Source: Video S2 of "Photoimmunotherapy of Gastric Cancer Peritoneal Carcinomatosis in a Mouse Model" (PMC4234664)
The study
The authors test photoimmunotherapy (PIT), in which an antibody carrying a light-activated dye binds tumour cells that are then exposed to near-infrared (NIR) light. They use N87-GFP, a human gastric cancer line expressing HER2 and GFP, in culture and in mice. The conjugate is tra-IR700: the anti-HER2 antibody trastuzumab linked to the photosensitizer IR700.

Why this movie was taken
It is the propidium iodide (PI) counterpart of a DIC movie (Video S1) of an N87-GFP cell given PIT in culture. For this microscopy, cells were incubated with tra-IR700 (10 µg/mL, 6 h), washed, and given PI in the medium 30 min before light. PI is normally kept out by an intact membrane; it fluoresces when it enters a cell and binds nucleic acids. Single greyscale panel; bright means PI signal in the fluorescence frames. The file opens on a transmitted-light view of the cell; the caption does not mention this view. Flashing light marks NIR irradiation (2 J/cm2). Total observation 25 min; frame interval and scale not given. GFP is not described as shown.

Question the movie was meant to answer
Does PI signal in the cell change over the observation period with NIR light, and if so, when and where?

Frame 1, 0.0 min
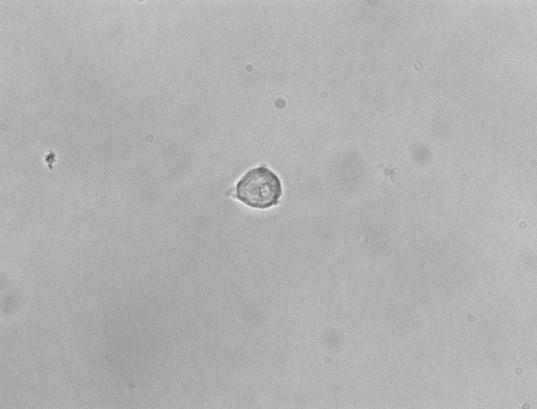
A single N87-GFP gastric cancer cell sits isolated on the dish, carrying tra-IR700 that should be bound to HER2 along its plasma membrane, with some probably internalised during the 6 h incubation; the conjugate itself is not visible here. While intact, the membrane and its ion pumps hold osmotic balance against the proteins and other solutes trapped inside, and it excludes PI, a charged dye already waiting in the medium. The experiment asks whether exciting IR700 with NIR light breaks that barrier. In other PIT work, excited IR700 damages the membrane it is attached to, and water influx, swelling and blebbing follow within minutes; PI reaching nucleic acids would report the loss of integrity.

For now the cell looks structurally intact. In this transmitted-light view, it keeps a sharp, continuous margin, a compact and slightly angular outline, and a textured interior with structures that probably include the nucleus and nucleoli. A short, tapering extension on one side is probably a protrusion or retraction fibre holding it to the substrate, and the small bump on the opposite edge is too minor to call blebbing. Intact morphology suggests a living cell but does not prove PI exclusion, which only the fluorescence frames can test.

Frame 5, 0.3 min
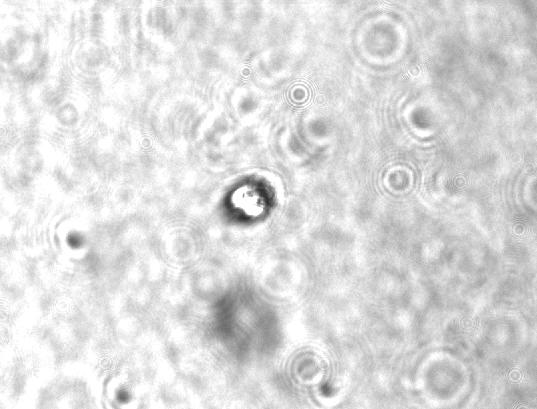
The cell is now receiving its NIR dose, the step that should turn tra-IR700 on its membrane from a passive label into a damaging agent. Just before this, the view switched briefly to fluorescence and the cell gave no detectable signal, so its membrane was keeping PI out before the light, at least down to the display's black level. GFP bleed-through and autofluorescence were also too weak to show. The coarse interference rings across the whole field now fit coherent NIR light reaching the camera, so this is probably one of the irradiation flashes. The saturated cell centre is most likely transmitted light refracted by the thick, rounded cell body, and should not be read as PI bound in the nucleus.

In other work, light-excited IR700 undergoes a ligand-release reaction that makes it hydrophobic, so the conjugate aggregates and damages the membrane (PMC9523356); reactive oxygen species may add to the damage. Such chemistry could be starting at HER2 sites here, but nothing in this view shows it. The dark rim and the missing tapering extension cannot be taken as swelling or retraction, because the optics changed too.

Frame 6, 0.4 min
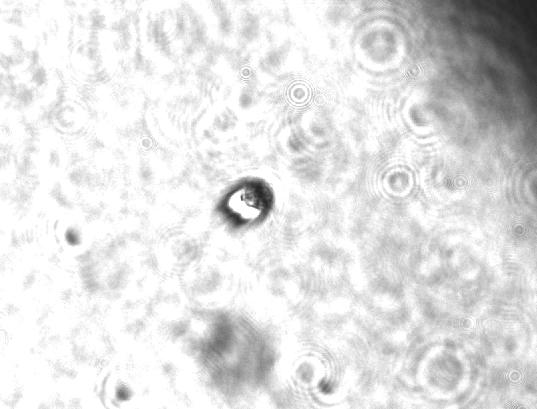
The cell is probably still collecting its NIR dose, so excitation of IR700 at HER2 sites should be continuing, but no structural response can be identified yet. The body stays compact, with no obvious blebs or large swelling. Its bright centre has narrowed and more of the textured interior shows through, but the illumination became brighter and uneven at the same time. Tilting or moving the light source would redirect light refracted through the rounded cell, so this is not evidence of cytoplasmic rearrangement or PI entry.

The cell lies away from the shaded corner of the field, so it is still well lit, although the dose it has absorbed cannot be read from brightness here. A lag would be reasonable: even if membrane damage has begun, water and ions must cross leaking sites before volume changes visibly. An undamaged membrane would look the same at this stage, and only PI fluorescence can test the barrier.

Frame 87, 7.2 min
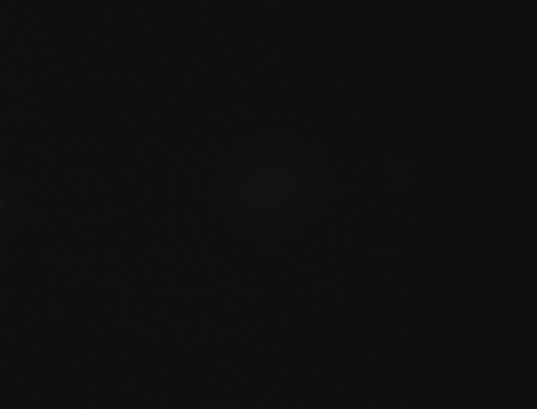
The cell has been letting in a little PI for several minutes, so its membrane barrier is probably already leaky, though far from open. The view returned to fluorescence right after the flash, and for about a minute and a half the cell stayed as dark as it had been before the light. A faint glow then became detectable at the cell about 2 min into the movie and has grown ever since, yet it is still very weak, with no sharp, nucleus-shaped signal.

Because the cell gave no detectable signal before light and for a while after it, this rise is hard to explain by constant autofluorescence, GFP bleed-through or PI bound beforehand; slow PI entry and binding to RNA or DNA fits better. The display's black level could hide a still earlier start. In other PIT work, water enters first and swells the cell, while larger charged dyes follow only later (PMC5354669), so a small PI signal does not mean small damage; swelling cannot be seen here because the cell edge is invisible in this view.

A faint haze with a brighter point has also grown at one edge of the field, perhaps from another PI-positive cell lying mostly outside it.

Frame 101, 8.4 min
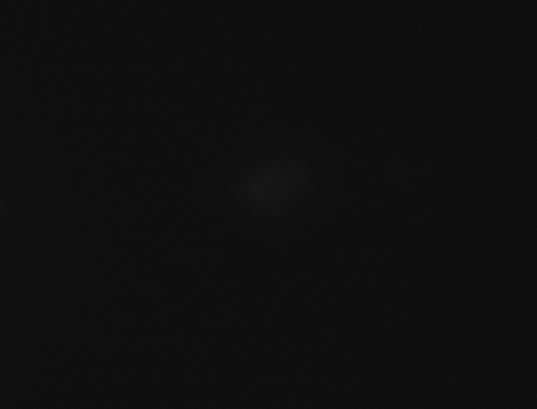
The cell keeps admitting PI, and the leak is getting faster: its signal grows by more than half in about a minute and sharpens into a compact oval, while most of the surrounding medium stays dark. This continues the slow climb of the preceding minutes rather than starting a new one, and supports a leaking membrane over any constant background.

The gradual climb suggests a slow leak through limited lesions rather than a sudden rupture. PI brightens strongly when it binds nucleic acids, and binding holds it in the cell, so even a small continuing influx would accumulate. The oval is about one and a half times as long as the starting cell. Its brighter side lies over the original cell body, where RNA- and DNA-rich material should be; its dimmer side reaches beyond the original margin, so it is probably swollen cytoplasm or a bleb, although no membrane can be seen here.

The haze at one edge of the field also strengthens and spreads inward from a bright point on that edge, which fits another PI-positive cell mostly outside the view.

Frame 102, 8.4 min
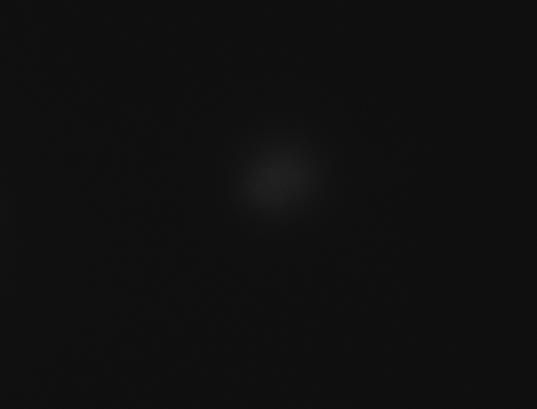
The cell's barrier has abruptly given way, turning the slow leak into a burst. Its total signal rises about two and a half times in one step of some five seconds, after minutes of gains of only a few per cent per step. A brighter lamp or longer exposure does not explain this, because the haze at the field edge, which would have brightened too, is unchanged.

The gain is lopsided: the dimmer side of the oval roughly triples and the brighter side does not quite double, with the largest increase at the original cell margin on that dimmer side. This side had already extended beyond the starting outline, so a bleb or swollen edge may have torn or become suddenly permeable there, but the membrane itself is not visible. PI could be flooding in and binding RNA in the cytoplasm, or PI-bound material could be starting to spill out; the glow is broader and rounder, which fits either, or osmotic swelling.

The slow, limited leak of the preceding minutes therefore seems to have been an early stage, followed by rupture. The edge haze staying steady is what a separate source, such as another dying cell, would do.

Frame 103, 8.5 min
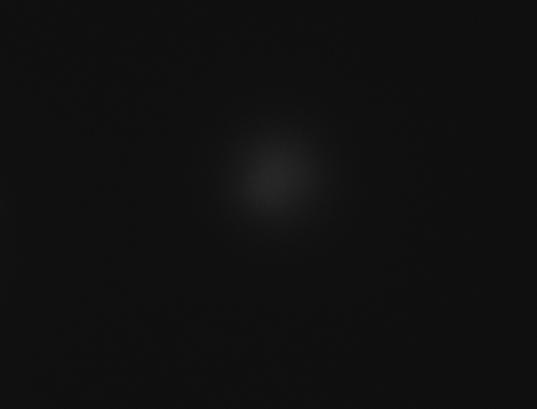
The cell is still bursting: within another five seconds or so its signal rises by about two-thirds and its glow spreads well beyond the original cell margin. The glow at half its peak brightness now covers more than twice the starting cell's footprint, and the largest gain lies at or just outside that margin rather than over the cell centre. PI-stained material is therefore probably beginning to pour out through the breach, although a large swelling or bleb, blurred by defocus, would also widen the glow.

The peak brightens by only about a third, less than the total, so the signal is spreading as well as intensifying. Rapid staining of RNA, including RNA on its way out, could do both. The haze at the field edge again does not change, so brighter excitation cannot account for the gain.

The side of the glow that jumped first no longer stands out alone, which suggests that dye and contents are now moving through the whole remnant. One tear could do this, since small molecules cross a cell within seconds, so it does not show that lesions are spread over the membrane. No sharp nucleus can be seen.

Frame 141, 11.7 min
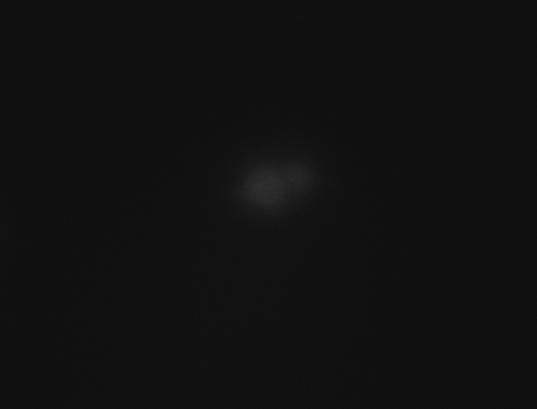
The burst cell loses a cloud of PI-stained material, while PI builds up on what stays behind. The glow spreads into the medium as its centre dims; total signal in the field peaks around 9.2 min, so staining was still going on while the material dispersed. The cloud's centre then moves more than two cell diameters away from the cell, and the cloud widens and fades, though a trace remains. Defocus alone would not readily make such a cloud move away. It is probably PI-bound RNA or other nucleic acid. Escaping GFP is unlikely to be what is seen, because the same GFP gave no detectable signal while concentrated in the intact cell, though GFP is released by cells ruptured by PIT in other work (PMC5354669).

As the cloud clears, the cell keeps a compact, two-lobed signal that slowly brightens and sharpens. The larger, stronger lobe lies over the starting cell body, and its anchored DNA would not wash out, so PI can keep binding there. The smaller lobe sits almost entirely outside the original margin, so it is more likely a bleb or extruded cytoplasm than a second nucleus, provided the cell has not shifted much. Some of the sharpening may be refocusing.

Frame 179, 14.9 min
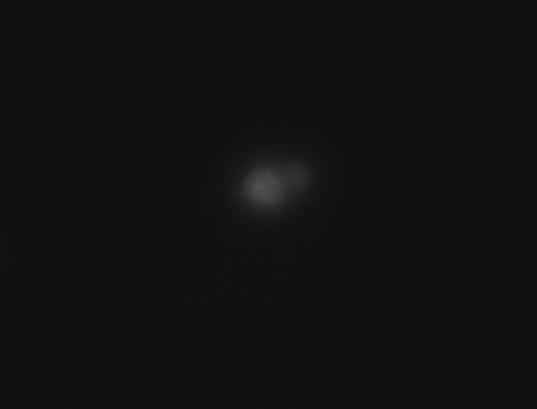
The cell stays permeable and keeps loading PI, most of all in one compartment. Over about three minutes the larger lobe roughly doubles in brightness, without a visible plateau and in nearly the same place, while the smaller lobe gains about half as much again. Stronger excitation or exposure would have lifted both by the same proportion, so the uneven rise points to PI binding fixed sites, most likely nuclear DNA in the larger lobe. Its brightest part is off-centre, perhaps denser chromatin, but this is unresolved.

The smaller lobe is clearly still taking up dye, so it is open to PI but seems to hold fewer stable binding sites. That fits RNA-containing cytoplasm in a bleb, though a second nucleus lying out of focus is still possible.

No new cloud leaves the cell, and the old one goes on fading, so the mobile material was probably largely lost already. The slow rise is probably set by dye supply and by PI working its way into packed chromatin, and it shows no sign that the membrane has resealed.

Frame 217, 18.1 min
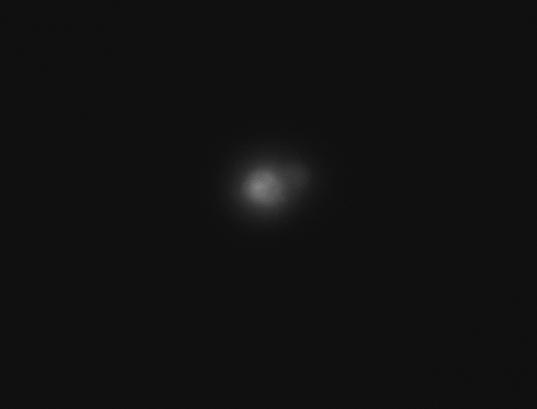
The dead or dying cell keeps binding PI in its larger lobe, which probably contains the nucleus, with no sign of saturation; the rise is about a third faster than in the previous three minutes. That lobe becomes markedly brighter yet holds its place and nearly its size, so the bound material is neither dispersing nor clearly shrinking into a condensed nucleus. Its off-centre bright region persists as the signal rises, which fits a fixed structure such as denser chromatin. The wider halo is mostly blurred light from the brighter lobe, not a new leak.

The smaller lobe stays attached, but its own gain has slowed to about a tenth, which weakens the second-nucleus idea: even an out-of-focus nucleus should brighten in proportion if it had equal access to dye. A bleb or cytoplasm whose few sites are nearly filled fits better.

Loading that speeds up long after the mobile cloud left does not look like a fixed set of sites filling toward saturation. Loosening chromatin may be exposing more sites, or dye may be reaching the nucleus more easily, but both are guesses, and an unknown display scaling could exaggerate the acceleration.

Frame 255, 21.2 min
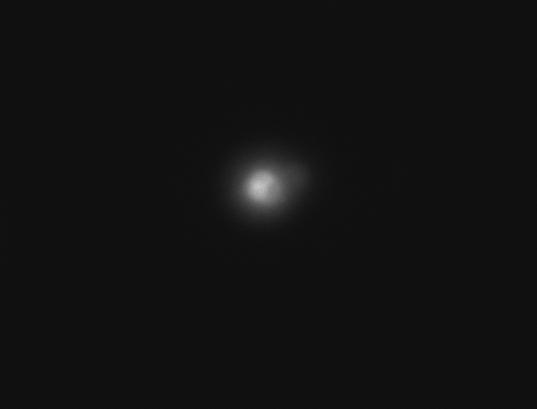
The ruptured cell is still loading PI onto what is probably nuclear DNA, with no plateau some nineteen minutes after its signal first became detectable. The larger lobe brightens faster again over these three minutes, but smoothly, with no jump that would suggest a new rupture, and stays in place.

The gain is uneven within that lobe: a bright core now stands out from a dimmer shoulder on the side facing the smaller lobe. The core may be the nucleus itself and the shoulder nearby cytoplasm, so my earlier treatment of the whole larger lobe as nucleus may have been too broad. Modest nuclear condensation could also sharpen the core, but preferential brightening alone would make it look more compact.

The smaller lobe has stopped gaining once the blurred light from its brightening neighbour is allowed for, and it does not measurably fade. It probably has few stable binding sites that are now filled; slow RNA loss or bleaching could also be offsetting any new binding there.

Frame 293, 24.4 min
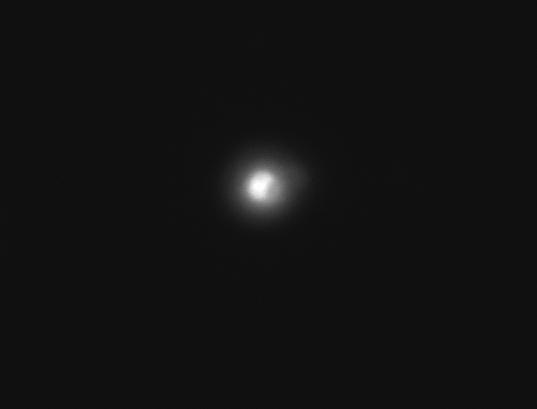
The dead or dying cell is still loading PI as the movie nears its end, almost entirely into one fixed core that is probably nuclear DNA. The core brightens steadily and its contrast with the adjoining shoulder grows, while the outer part of the smaller lobe fades slightly. Brighter excitation or simple refocusing would not readily produce these opposite trends; the lobe may be losing RNA or bleaching.

The core has a flattened, slightly indented face toward the shoulder, and the two together form one rounded body. This could be an off-centre nucleus pressed against remaining cytoplasm, or dense and loose chromatin within a single nucleus. Its footprint barely changes, so clear nuclear shrinkage is not shown, and near-white pixels hide internal detail.

Overall, the cell excluded detectable PI before the light, began to leak about a minute and a half after it, burst some six minutes later, and then loaded PI into this core, as expected if PIT permanently breached the membrane. Without an untreated cell here, the movie alone cannot prove that light caused it.

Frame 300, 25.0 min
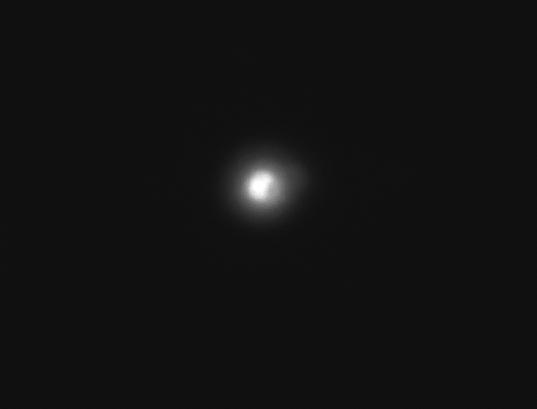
The cell ends the movie as a permeable remnant that is still taking up PI. In this last half minute the core, probably nuclear DNA, keeps its flattened face, position and size. Its brightest part has reached the display's limit and can show little further rise, but signal summed over the cell grows by about three per cent, at the same pace as in the preceding minute, and the unsaturated shoulder and halo rise too. Binding sites are therefore not full, and any apparent levelling of the core comes from the display.

The shoulder and faint smaller lobe persist, with no new cloud leaving and no fragmentation of the core. The smaller lobe's slight fading seems to continue. Since bound PI can stay on DNA even if a membrane reseals, signal alone cannot prove that the membrane is still open, and dye already inside could keep moving onto DNA; even so, a rise sustained to the last moment is better explained by lasting damage.

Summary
An intact cell membrane keeps PI away from nucleic acids. In other PIT work, NIR light turns membrane-bound antibody-IR700 hydrophobic (PMC9523356), and the damaged membrane lets in water first and larger dyes later (PMC5354669). Here a single N87-GFP cell starts structurally intact (0.0 min), shows no detectable PI signal in fluorescence just before the light, and shows no clear structural response in the probable irradiation views (0.3–0.4 min). It stays dark until a faint glow appears at about 2 min and grows slowly to 8.4 min, which suggests a slow leak. Then, within about ten seconds, its signal rises more than fourfold, starting on one side and spreading beyond the cell margin: probably rupture. A faint cloud drifts off and fades through 11.7 min, while a compact two-lobed signal stays behind. From 11.7 to 24.4 min the larger lobe, over the original cell body, keeps brightening in place and resolves into a bright core, probably nuclear DNA, beside a dimmer shoulder. The smaller lobe, outside the original margin, gains at first, levels off, then fades slightly. At 25.0 min total signal is still rising although the core is near display white. Membrane swelling and tearing were never seen directly.

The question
Yes, PI signal increases after the light. The cell is dark before irradiation and for about a minute and a half after it. The slow rise begins at about 2 min, a burst follows at 8.4–8.5 min, and the compact signal then climbs until the end with no plateau. "Where" is first faintly at the cell, then a broad glow that spills past its margin, then mainly one fixed region that is probably the nucleus. The display's black level could hide an earlier start. The order, with a dark baseline before light, fits light-triggered membrane failure, but one cell without light-only, conjugate-only or unirradiated controls cannot prove the cause. In the companion transmitted-light movie (Video S1), another treated cell forms blebs within about a minute of light, before PI becomes detectable in this cell; that fits early swelling but is not a control.

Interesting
1. Membrane failure seems to have two stages: about six minutes of slow leak, then a burst that sheds a drifting cloud. Confidence is high in the two rates and moderate that material escaped. The cloud is probably PI-bound RNA; GFP bleed-through is unlikely because the intact cell showed none. Imaging GFP, PI and a membrane dye in separate channels, with RNase-treated permeabilised controls, would test this.

2. The core loads PI for over ten minutes after the cloud leaves, and faster as time goes on until display saturation. Chromatin may be loosening, or dye access to the nucleus may be improving. Confidence is high in the slow rise and low in its cause. Compare detergent-permeabilised cells at several PI concentrations, alongside labelled histone and fixed exposure.

3. The smaller lobe lies outside the starting cell outline, on the side where the burst began, and does not load like the core. It may be a nucleus-free bleb that gave way first. Confidence is moderate that it is a bleb and low that it was the rupture site, since the cell could have shifted. Simultaneous DIC, a membrane dye and a DNA label in z-stacks would decide.

